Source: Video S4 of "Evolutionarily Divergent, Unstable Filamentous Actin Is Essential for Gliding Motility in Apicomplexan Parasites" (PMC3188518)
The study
The authors compare actin from the parasites Toxoplasma gondii and Plasmodium with conventional actins, change single residues of Toxoplasma actin (TgACTI) to those of mammalian muscle actin, and test what the changed actins do in the test tube and in living parasites. Toxoplasma moves over surfaces by actin-dependent gliding; circular and helical gliding are the typical forms described for it.

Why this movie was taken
It is one of a set of gliding recordings of parasites expressing normal or altered actin. The parasites are Toxoplasma tachyzoites (RH strain) of the DD-G200S line: besides their own actin they carry a second TgACTI copy with glycine 200 replaced by serine, fused to a degradation domain so that it accumulates only when Shield-1 is added. They were treated with Shield-1 for 40 h and filmed in Ringer's solution on uncoated glass. Single greyscale panel; no fluorescent marker is described for these recordings. One frame per second for 60 s; no clock or scale bar is visible in the two frames seen.

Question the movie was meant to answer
How does a parasite expressing this altered actin move on glass over one minute, and what path does it follow?

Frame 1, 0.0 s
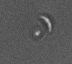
A Toxoplasma tachyzoite has no cilia and does not crawl by changing shape; it glides by running a motor beneath its surface. From other work, adhesins secreted at the apical end grip the substrate, and myosin A, anchored in the inner membrane complex under the plasma membrane, drives actin filaments and their linked adhesins rearward, pushing the cell forward. Subpellicular microtubules hold the body in a curved, slightly twisted shape, which probably helps set circular or helical paths.

The parasite's actin turns over very quickly. It was long described as short, unstable filaments, although later imaging of purified actin shows long filaments that treadmill rapidly (PMC10902351). Replacing glycine 200 with the serine found in muscle actin is expected to strengthen filament contacts. Shield-1 lets this altered copy accumulate alongside the native actin, so the movie asks whether a mixed, probably more stable filament pool still supports directed gliding.

At the start, one tachyzoite lies flat enough on the glass to show its whole length, a slender crescent with tapered ends, so the altered actin has not grossly deformed it. A single frame cannot show whether it is gliding or which end is apical. The small compact body on its concave side could be debris or another parasite seen end-on; whether it moves may help decide. Without a label, actin itself is invisible here.

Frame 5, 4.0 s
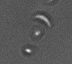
The tachyzoite is gliding: it advances counterclockwise along its own curve, concave side inward, covering roughly a third of its length in 4 s. Progress is slight over the first two seconds, then clearly faster, as if adhesion or motor engagement had been limiting. The trailing tip follows along the body's arc, as expected if adhesins pulled rearward by myosin-driven actin push the cell forward, and the crescent keeps its shape. The leading tip is therefore probably apical. This looks like the start of circular gliding, but so short an arc cannot yet exclude a helical turn.

The compact body inside the curve stays put, so it is attached debris or a non-motile cell. A brighter body that comes in beside it moves quickly with little change in form, and is probably drifting in the medium. The tachyzoite's curved path differs from that drift, so flow alone is unlikely to explain its movement. The altered actin has thus not abolished motility in this cell.

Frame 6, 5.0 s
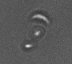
The tachyzoite keeps gliding along its curve without a pause. Both tips move counterclockwise by about 15% of a body length in this second, the leading tip curving down around the concave side and the trailing tip following the same arc. Because front and rear advance together and the crescent keeps its length and bend, the force probably acts along the body, as expected if myosin A moves adhesin-linked actin rearward, rather than by stretching and retracting. For a parasite about 7 µm long (from other work), this would be near 1 µm/s, within the range usually reported for gliding. The mixed actin pool is therefore sustaining movement so far, though native actin could be doing much of the work.

The bright body below moves faster and in another direction, turning slightly, while a blurred body at the upper edge leaves the field. Both fit drift in the medium, but the bright one could be a loosely attached parasite. The compact body remains anchored.

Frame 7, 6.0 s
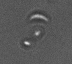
The motor keeps driving the tachyzoite at an even rate: both tips again advance counterclockwise by about 14% of body length, almost the same as the second before. Actin turnover and adhesin release at the rear are therefore probably keeping pace with rearward pulling, with no sign yet of stalling on a stabilised filament pool, though native actin may still carry much of the load. The whole crescent also turns by roughly 10–15° and keeps its bend, so the cell is steering along an arc set by its own curvature. At this rate a full circle would take about 25–30 s. The body stays flat on the glass without the roll or lift of a helical turn, which favours circular gliding, but the arc is still short.

The bright body slows to about the tachyzoite's own speed and tilts, but its heading stays close to that of earlier seconds. An uneven but steady-headed path fits something carried by the medium near the glass, perhaps brushing it; a loosely attached parasite remains possible. The compact body stays anchored.

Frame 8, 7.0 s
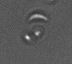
The tachyzoite keeps gliding counterclockwise, but its motor output drops: the leading tip gains only about 5% of a body length and the trailing tip slightly more, against about 14% in the previous second. The crescent turns by only about 5° and keeps its bend, so speed and turning fall together, as expected if body curvature sets the path. Fewer engaged adhesins, slow release at the rear or slower actin turnover could each cause this. Wild-type tachyzoites also glide unevenly, so one slow second cannot be blamed on the serine-200 actin. The 25–30 s estimate for a circle assumed a steady rate and now looks too short if this slowing lasts.

The bright body speeds up again, moving about 30% of a tachyzoite length largely sideways to its long axis while rotating. Gliding drives a cell along its axis, so tumbling in the medium fits better than a gliding parasite. The compact body stays anchored.

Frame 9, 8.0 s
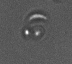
The tachyzoite's motor is almost idling. The trailing tip creeps forward by about 5% of a body length, the leading tip by only about 2–3%, close to the limit of what can be resolved, and the crescent turns just a few degrees. The slowing of the previous second has therefore deepened, with no reversal or detachment. The body stays flat and curved, so the adhesins probably still hold the glass while little rearward force reaches them. Stiffer filaments that turn over slowly could cause this, but so could poor grip on uncoated glass or the normal stop-start gliding of tachyzoites.

The bright body moves about 27% of a tachyzoite length, now nearly along its long axis. It keeps the same overall heading it has had since it appeared and is simply passing beside the compact body, so nothing suggests that the two are tied together. Drift of a loose particle or parasite, turning as it goes, still explains it best.

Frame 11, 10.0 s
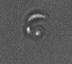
The tachyzoite creeps on without truly restarting. Both tips advance counterclockwise by about 7% of a body length in the first second but only about 2–3% in the next, an average near 5% per second, roughly a third of the earlier best rate. The crescent turns about 5° per second on average and keeps its bend. At this pace a full circle would take more than a minute. The adhesins have evidently kept their hold, and small advances along the same arc suggest that force transmission or rear release fluctuates on a stable track, which suits circular gliding. Native and serine-200 actin could both contribute, and their shares cannot be separated here.

The bright body shifts about 15% of a tachyzoite length in the first second, then almost stops, still on its straight course past the anchored compact body and now close ahead of the tachyzoite's leading tip. It looks longer, with a dim tapering end, as a tilted parasite lying down would, though defocus could mimic this. A loose second parasite briefly touching the glass would fit both the change in shape and the pause.

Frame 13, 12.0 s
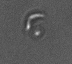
The tachyzoite's front comes to overlap the bright body while its slow creep continues. The trailing tip advances only about 4–7% of a body length per second, still counterclockwise, much as in the two seconds before, so the meeting has not clearly changed the motor's output. The bright body closes most of the gap by moving toward the leading tip, about 15% of a tachyzoite length, mostly in the first second, while its outer end swings round. A faint bridge appears at 11 s and is a clear, narrow neck by 12 s.

The neck lies where the parasite's own dim, tapered front should be, so it is probably that front meeting the tapered end of a second, tilted parasite. From other work, tachyzoites can bind particles at the front and carry them rearward, but overlap at different heights would also join two bodies optically, and nothing here shows adhesion. The continued slow pace is therefore weak evidence either about contact drag or about serine-200 actin. The sharp bend lies at the junction, so it need not mean the crescent itself has deformed.

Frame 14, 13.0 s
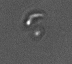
The tachyzoite keeps creeping while the bright body moves onto its front. The trailing tip advances by about 5–7% of a body length, the same slow rate as before, so the motor is still working; the front is hidden beneath the bright body and its progress cannot be judged. The bright body moves about a quarter of a tachyzoite length toward the crescent, in the direction it has followed all along, and the neck shortens as the two overlap more.

The bright body also becomes rounder and brighter and loses its dim outer tip, as an elongated cell would if it tipped up off the glass. A second parasite drifting end-on across the first explains the steady heading and the shortening neck without any pull. Capture by apical adhesins coupled to actin is not excluded, but it would carry the body rearward along the tachyzoite's surface, and that has not been seen. The compact body stays anchored and takes no part in the movement.

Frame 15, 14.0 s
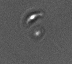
The bright body passes over the front half of the tachyzoite, which barely glides meanwhile. The brightest mass moves from the front to near mid-body, roughly 35–40% of a cell length in one second, and the parasite's tapered front shows beyond it, about where the body had sat. The earlier neck was therefore partly the tachyzoite's own front end.

This step happens to run rearward along the crescent, as capture by apical adhesins and rearward carriage by myosin A and actin would predict. But the body also keeps the overall heading it had before it touched the tachyzoite, and it moves several times faster than the parasite is gliding, so drifting across the cell is the simpler explanation. Two bodies overlapping at different heights would also brighten the middle. The trailing tip advances by only a few percent of a body length, so gliding remains slow, and the crossing gives no evidence about the motor's load.

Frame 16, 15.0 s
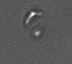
The bright body continues across the tachyzoite toward its convex side while gliding stalls. The brightest mass shifts by about 15% of a body length, against 35–40% in the second before, and mostly outward across the cell rather than along it. The front stretch it leaves behind is correspondingly longer. An outward course does not fit rearward carriage by surface adhesins, which would follow the cell's length; a particle or second parasite drifting over the tachyzoite, perhaps slowed by brief sticking, fits better. The tachyzoite's tips shift by only about 2–5% of a body length, so the adhesins gripping the glass probably transmit little net force.

The mass now has an outward corner, and a dim gap separates it from the rear segment. That fits an overlapping body beginning to leave on the convex side, with its dark halo crossing the tachyzoite. A bend in one cell would look similar, and only separation can decide. The compact body stays anchored.

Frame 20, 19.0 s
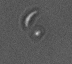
The bright body comes clear of the tachyzoite, which then speeds up along its arc. By 16 s the body lies beyond the convex side, and over the next two seconds it leaves across the upper edge at about 20–25% of a tachyzoite length per second. It left from near mid-body without reaching the rear and crossed from concave to convex side on much the course it came in on, so it was a loose particle or second parasite passing over, perhaps with brief sticking. The tachyzoite reappears as one unbroken crescent, so the corner and gap came from overlap.

Gliding recovers after separation. The crescent hardly turns in the first second, then turns about 7–10° per second counterclockwise, with the trailing tip gaining roughly 7–10% of a body length per second and the leading tip about 5%. Drag or disturbed adhesion during contact could explain the stall, although slowing had begun earlier. The parasite still stays flat on its arc, supporting circular gliding with serine-200 actin present.

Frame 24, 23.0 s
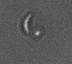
The tachyzoite pauses again, then returns to nearly its best gliding rate, this time with nothing touching it. Over the first two seconds the leading tip gains only about 3–4% of a body length per second. In the first of these, the trailing end swings toward the concave side, so the rear bends slightly more. The rear was probably held loosely while the front stayed gripped. From 21 s both ends advance together again, by about 13% of a body length per second at the front and 13–18% at the rear, and the crescent turns 12–13° each second, counterclockwise as before.

A pause without contact suggests that collision drag is not needed to stall this cell. Fluctuating adhesion, slow rear release or slow actin turnover could all do it, and wild-type cells pause too. Recovery to the 5–6 s rate argues against progressive jamming by serine-200 actin. Turning again rises and falls with speed, supporting curvature-guided circular gliding. The compact body stays anchored.

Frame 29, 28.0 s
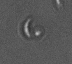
The tachyzoite glides in two short bursts around a stall. It advances about 14% of a body length in the first second, nearly stops for three seconds, then gains about 10% in the last. In both bursts the two tips move together and the crescent keeps its bend, so the motor drives the cell as a unit. During the stall the body stays flat, probably still gripping glass, while little net force reaches the substrate. No contact is visible, again pointing to weak adhesion, slow rear release or uneven actin turnover; serine-200 actin need not be responsible.

Turning follows speed less closely than I proposed: the cell turns only about 5° in the first burst and hardly at all in the last, so local grip probably also steers it, and its circle need not be regular.

A long, tapered body enters at the upper edge and swings its visible end sideways. It looks like another parasite, perhaps the earlier bright body, but its identity and attachment cannot be judged.

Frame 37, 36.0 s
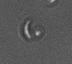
The tachyzoite enters its longest slow spell so far: it gains only about 10% of a body length in eight seconds, less than it covered in one good second earlier. It stays flat on the glass and neither reverses nor detaches, so adhesins probably still hold it while little net motor force reaches the substrate.

What movement there is comes unevenly. Around 32 s the rear creeps forward while the front swings toward the concave side and gains little, so the crescent bends more tightly. By 35 s the front has moved on and outward and the body relaxes to its usual curve. The rear was probably pushed against a held front until front adhesins slipped or released, with the elastic microtubule-supported body springing back; a slight twist or tilt could look similar. The ends therefore do not always move as a unit.

So long a pause weakens my argument from the 21–23 s recovery against progressive jamming by serine-200 actin, though poor grip on uncoated glass remains possible.

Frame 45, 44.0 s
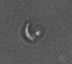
The tachyzoite slips back slightly, then breaks its long stall with one forward step and stalls again. At 37 s both tips shift back by about 4% of a body length. Over the next two seconds they advance counterclockwise by about 20% and the crescent turns about 12–14°. From 39 to 44 s there is almost no further progress: a creep of a few percent at 41 s is undone by 42 s. These backward shifts are small, but they exceed the jitter while the cell is held, and the compact body does not move, so they are probably real. Elastic recoil or slipping adhesins could cause them. A reversed motor is also possible, because in Toxoplasma slower actin turnover makes back-and-forth gliding more frequent (PMC11631758).

In the forward step front and rear move together and turning again accompanies advance, so body curvature probably guides the path when both ends release cleanly. The step shows that the motor can still work after a long pause, which argues against irreversible jamming. Progress is now mostly rare steps between long holds, however, as expected if load builds until adhesins release or filaments rearrange. Serine-200 actin could prolong those holds, but so could erratic grip on uncoated glass. The neighbouring parasite-like body leaves without touching this cell, so contact explains neither the step nor the stall.

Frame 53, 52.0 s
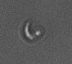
The tachyzoite slips back along its own arc and then recovers most of the loss. It holds still until 47 s, and by 48 s both tips have moved clockwise together by about 20% of a body length, as the crescent turns back some 15°. It stays there until 51 s, then advances about 13% by 52 s, ending close to its 44 s position. The anchored compact body does not move, so the parasite really shifted.

Its adhesins may have released and let strain stored in a remaining attachment pull it back, with the motor or elastic return restoring it. A motor-driven reversal is an alternative: tachyzoites also show back-and-forth patch or pendulum gliding, and slowing actin turnover with a drug makes it more frequent, which modelling attributes to actin that recirculates instead of flowing only rearward (PMC11631758). A more stable serine-200 filament pool could act in the same direction, though nothing here shows the actin. Flow is a third possibility: a faint body drifts past in roughly the backward direction before the slip, although similar drift earlier did not push the cell back.

With the smaller backward shifts of the past ten seconds, the parasite now looks as if it rocks over part of its arc, so the 37–39 s step is weaker evidence of productive gliding. Poor grip could explain this without serine-200 actin.

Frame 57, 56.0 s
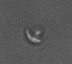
The tachyzoite breaks out of its rocking and makes its fastest sustained advance so far. It gains almost nothing until 54 s, but during this hold its front tip swings toward the concave side and the crescent bends more tightly than at any earlier time. Then both tips move counterclockwise together by about 20% of a body length each second, and the crescent turns about 30–35° in two seconds. This carries it roughly 40% of a body length beyond its 44 s position, so it is net gliding and not just recovery of lost ground. Tightening before release resembles the bend seen around 32–34 s: the motor may load the elastic body against a held front until the adhesins give way.

The front half also changes: by 55 s it bends and broadens, and by 56 s it looks thick and mottled. The cell is probably twisting or rolling, which could begin a helical turn. The anchored compact body dims as the parasite's front comes alongside it, and it had brightened when the parasite slipped away, so the two halos probably overlap and a focus change is not needed. So late a burst argues strongly against irreversible jamming by serine-200 actin, though native actin may provide much of it.

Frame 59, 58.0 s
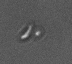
The tachyzoite leaves its flat circular path, rears up and flips over. By 57 s its front half has shrunk to a compact, very bright end while the slender rear stays almost in place. The front probably released its adhesins and tipped up off the glass while the rear held. By 58 s the cell lies mostly flat again with its curve mirrored: the concave side now faces away from the anchored compact body, and the front has swung about 90° clockwise. A focus change cannot reverse the bend, but landing on the other side would.

On glass, circular gliders lie on one side and move counterclockwise, whereas helical gliders travel a clockwise arc while rolling 180°, then lift the apical end and flip back (PMC3906025). The lift and flip seen here resemble that last step, but no clockwise forward arc preceded them, the rear shifts sideways and the cell gains no clear ground. The clockwise swing about a held rear also fits the start of twirling, which is clockwise on the posterior end (PMC3906025), and a passive flop after losing grip remains possible. Circular gliding no longer describes the whole path, and the thickening at 55–56 s was probably the start of this roll. Serine-200 actin has not prevented the change in posture, whether or not the motor drove it.

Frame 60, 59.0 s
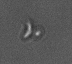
The tachyzoite moves along its new, mirrored curve, so the flip has put it on a different arc with the compact body now outside it. Both ends shift the same way, by roughly 20% of a body length at the lower end and about 25% at the upper, and the crescent turns about 20–25° counterclockwise. The reversed bend persists and deepens, supporting a real change of side. The upper tip is faint and drawn out, probably lifted off the glass.

The end I had read as the rear now leads. If that is right, the cell is slipping backward, as at 48 s, because a parasite flipped onto its other side should glide forward clockwise. The shift also points roughly the way loose bodies have drifted past, so flow could be carrying a weakly held cell. My assignment of the ends through the 57 s tip-up could be wrong, however: if the apical end came down on the other side, this counterclockwise movement is forward circular gliding resuming. One second cannot decide.

Over the minute, this parasite with serine-200 actin present moved mostly in circular bursts with long stalls and one late flip; the native actin's share remains unknown.

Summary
A tachyzoite glides without changing shape to crawl. From other work, apical adhesins grip the substrate while myosin A pulls actin and its linked adhesins rearward. Here native actin and probably more stable serine-200 actin should both be present.

The parasite glided counterclockwise along its own curve from the start, briskly at 4–6 s, and nearly idled by 8 s. It then crept at about 5% of its length per second while a loose body drifted over it (12–15 s) and left by 18 s, with no sign of adhesin-driven capture. Gliding recovered at 21–24 s, gave one more short burst at 28 s, then gave way to long holds with one step at 37–39 s. The parasite slipped back at 48 s, regained most of the loss by 52 s, and made its fastest advance at 54–56 s, for a little over half a circle in all. At 57–58 s its front tipped up and its curve came down mirrored, so it probably landed on its other side. At 59 s it moved along the new arc, perhaps backward.

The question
This parasite moved mainly by stop-start circular gliding: counterclockwise, flat on the glass, with the anchored compact body on its concave side (0, 8, 15 and 36 s). It did not close a circle. Its final seconds left that path through a flip (57–58 s) and movement on a mirrored arc (59 s), which could be part of a helical cycle, a twirl, or loss of grip with drift.

The movie answers partly. Path and rhythm are clear for this one cell until about 56 s; the ending is not, because the leading end cannot be identified. A companion recording of a parasite carrying a wild-type actin copy, treated alike, shows nearly two counterclockwise circles in the same minute with one pause of about six seconds, and two other recordings of this altered line also show long holds. That suggests the altered actin impairs progress, but single cells without an actin label cannot prove it.

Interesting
1. The parasite slipped back about 20% of its length and then recovered (48–52 s), after smaller backward shifts at 37 and 42 s. An elastic attachment may have recoiled, or the motor may have reversed; slower actin turnover makes back-and-forth gliding more frequent in Toxoplasma (PMC11631758). The slip is clear, its cause uncertain. Labelled adhesins and actin in TIRF microscopy, with beads reporting flow, would test this.

2. The crescent tightened during holds and then relaxed or moved on: around 32–35 s, and again at 53–54 s just before the fastest burst. The motor may have pushed the rear against a held front, loading the microtubule-supported body. I am moderately sure of the bending, less of the cause, since tilt looks similar. Fast three-dimensional imaging with traction force measurement could decide.

3. Long holds ended in sudden advances (37–39 and 54–56 s). Adhesion release or filament turnover may be limiting. The pauses are well supported; any link to serine-200 actin is a guess. Pause lengths should be compared across many cells with and without Shield-1, beside a wild-type actin copy given the same treatment, and on coated glass.

